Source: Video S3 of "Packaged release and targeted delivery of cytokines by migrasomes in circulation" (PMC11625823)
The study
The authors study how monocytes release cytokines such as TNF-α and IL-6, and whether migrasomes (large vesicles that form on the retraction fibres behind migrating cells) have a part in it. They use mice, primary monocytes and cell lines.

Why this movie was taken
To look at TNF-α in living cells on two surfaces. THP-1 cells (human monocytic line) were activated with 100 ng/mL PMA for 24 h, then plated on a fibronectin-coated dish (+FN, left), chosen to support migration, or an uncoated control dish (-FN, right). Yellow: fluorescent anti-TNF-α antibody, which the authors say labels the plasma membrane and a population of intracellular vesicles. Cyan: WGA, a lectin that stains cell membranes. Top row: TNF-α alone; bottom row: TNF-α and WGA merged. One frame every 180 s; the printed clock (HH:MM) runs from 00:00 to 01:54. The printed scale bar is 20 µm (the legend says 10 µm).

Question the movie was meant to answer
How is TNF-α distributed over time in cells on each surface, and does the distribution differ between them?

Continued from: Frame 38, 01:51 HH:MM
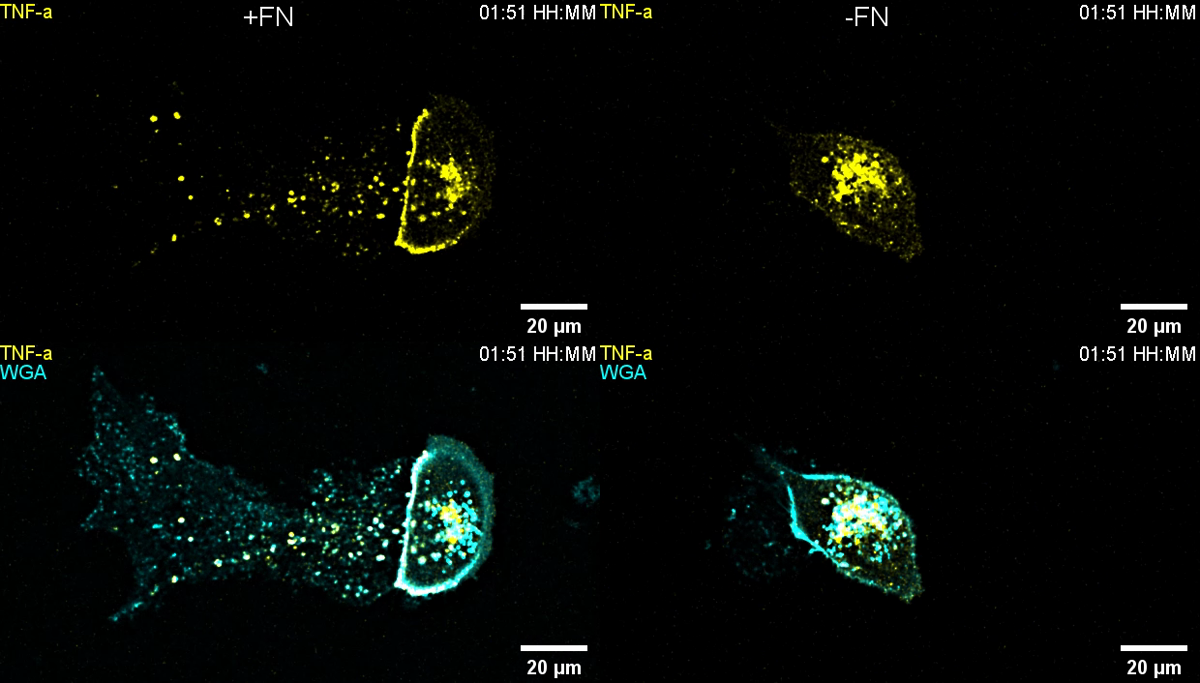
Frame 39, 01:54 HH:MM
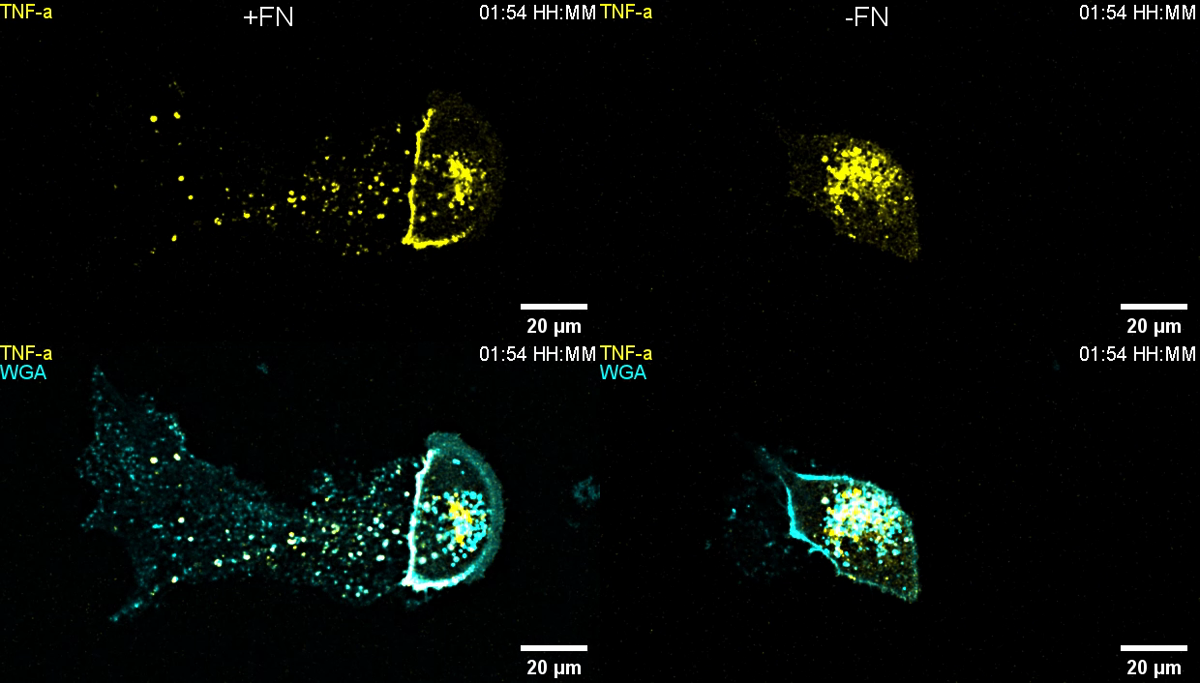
The fibronectin cell is still crawling as a unit: in three minutes its front advances nearly 3 µm and most of its rear about 2 µm, and the central TNF-α pool moves with them. The lamella spreads further and stays TNF-α-poor, while TNF-α still outlines the rear.

Several TNF-α- and WGA-positive vesicles just inside the rear keep their positions on the dish as the edge closes on them, and a punctum that touched the edge now lies outside. This again shows puncta that exist before the edge passes them, perhaps held in or under the thin rear near adhesions. Whether they are then enclosed as migrasomes is unresolved.

Without fibronectin, the cell reshuffles its central vesicles and leaves no clear TNF-α puncta. It is still attached by its thinned process, but it has not been motionless: since 00:00 its leading tip has crept 9–10 µm and its concave rear has drawn in about 5 µm, trailing fine TNF-α-poor WGA strands.

Over the movie, TNF-α becomes rear-enriched and is deposited in the trail of the fast-moving cell only. With one cell per surface, this links deposition to sustained migration, but shows neither a general fibronectin effect nor release of soluble, active cytokine.

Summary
PMA-activated THP-1 cells carry TNF-α on the plasma membrane and in intracellular vesicles. On fibronectin, the cell crawls by spreading a lamella and withdrawing its rear, probably through actin assembly and myosin contraction working against integrin adhesions. Its front advances nearly 40 µm by the printed bar (half that if the legend's scale is right). TNF-α vesicles crowd the narrowing tail at 00:30, and by 00:45 a row of puncta remains and TNF-α lines the concave rear. The tail releases between 00:51 and 00:57, leaving more puncta. TNF-α then outlines the straightened rear and, by 01:15, one flank, while the lamella stays dim. Deposition slows with withdrawal around 01:15 and resumes by 01:27, continuing to 01:54. The central TNF-α pool travels with the cell, but many vesicles near the rear stop on the dish and are left behind as the edge passes. Many deposited puncta carry WGA, fitting migrasomes, but torn tail fragments or vesicles left under the rear remain possible. Without fibronectin, the cell stays attached by a thinning process and creeps only 9–10 µm at its leading tip. It keeps its TNF-α vesicles central, apart from one brief excursion into the process at 00:21, and leaves no clear puncta.

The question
The movie answers partly. In these two cells the distributions clearly diverge. Both begin with central vesicles and dim surface label, although the fibronectin cell already has TNF-α puncta behind it at 00:00. By 00:30–00:45 it adds puncta to its trail, and from 00:45 to 01:54 TNF-α marks its rear edge and an increasingly populated trail. The cell without fibronectin keeps TNF-α mainly central throughout; its concave edge is WGA-rich yet TNF-α-poor, and drawing that edge in by about 5 µm leaves no TNF-α puncta. With one cell per surface, differing in shape and movement from the start, fibronectin's effect cannot be separated from migration or cell variability. The paper's L929 movie points the same way: the untreated cell migrates and leaves a TNF-α trail, while the cell given GLPG0187, an integrin inhibitor, stays in place and keeps its vesicles around the nucleus. The present movie shows neither the puncta's identity as migrasomes nor secretion of active cytokine.

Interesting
First, TNF-α concentrates along the rear from about 00:45, most strongly after tail release, and along a flank before it visibly retracts. At equal WGA brightness the rear carries about two to three times the TNF-α of the leading rim, so folded membrane alone is unlikely to explain it. Rearward membrane flow or local delivery could. I am confident of the pattern, not the cause. Imaging TNF-α beside a neutral membrane protein, with photobleaching and myosin inhibition, would test it.

Second, many puncta are fixed before the edge reaches them. From 00:57 on, about six in ten TNF-α vesicles within 9 µm of the rear occupy the same spot on the dish six minutes later, against two in ten near the front; one tail vesicle held from 00:21 until the rear released it about half an hour later. Trail cargo may therefore be captured at adhesions before fibres are exposed, whereas in L929 cells Myosin-5a carries secretory vesicles into migrasomes (PMC11291916). Confidence is good that they stop, low on where they sit. Fast TIRF with paxillin and tetraspanin-4 markers, followed by correlative electron microscopy, would show this.

Third, several old trail puncta keep their place and TNF-α label from 00:00 to 01:54, suggesting a lasting local depot. Persistence of label is clear; persistence of active TNF-α is not, since bound antibody may outlast or stabilise it. Tagged TNF-α, TACE inhibition and reporter cells on isolated trails could test this.

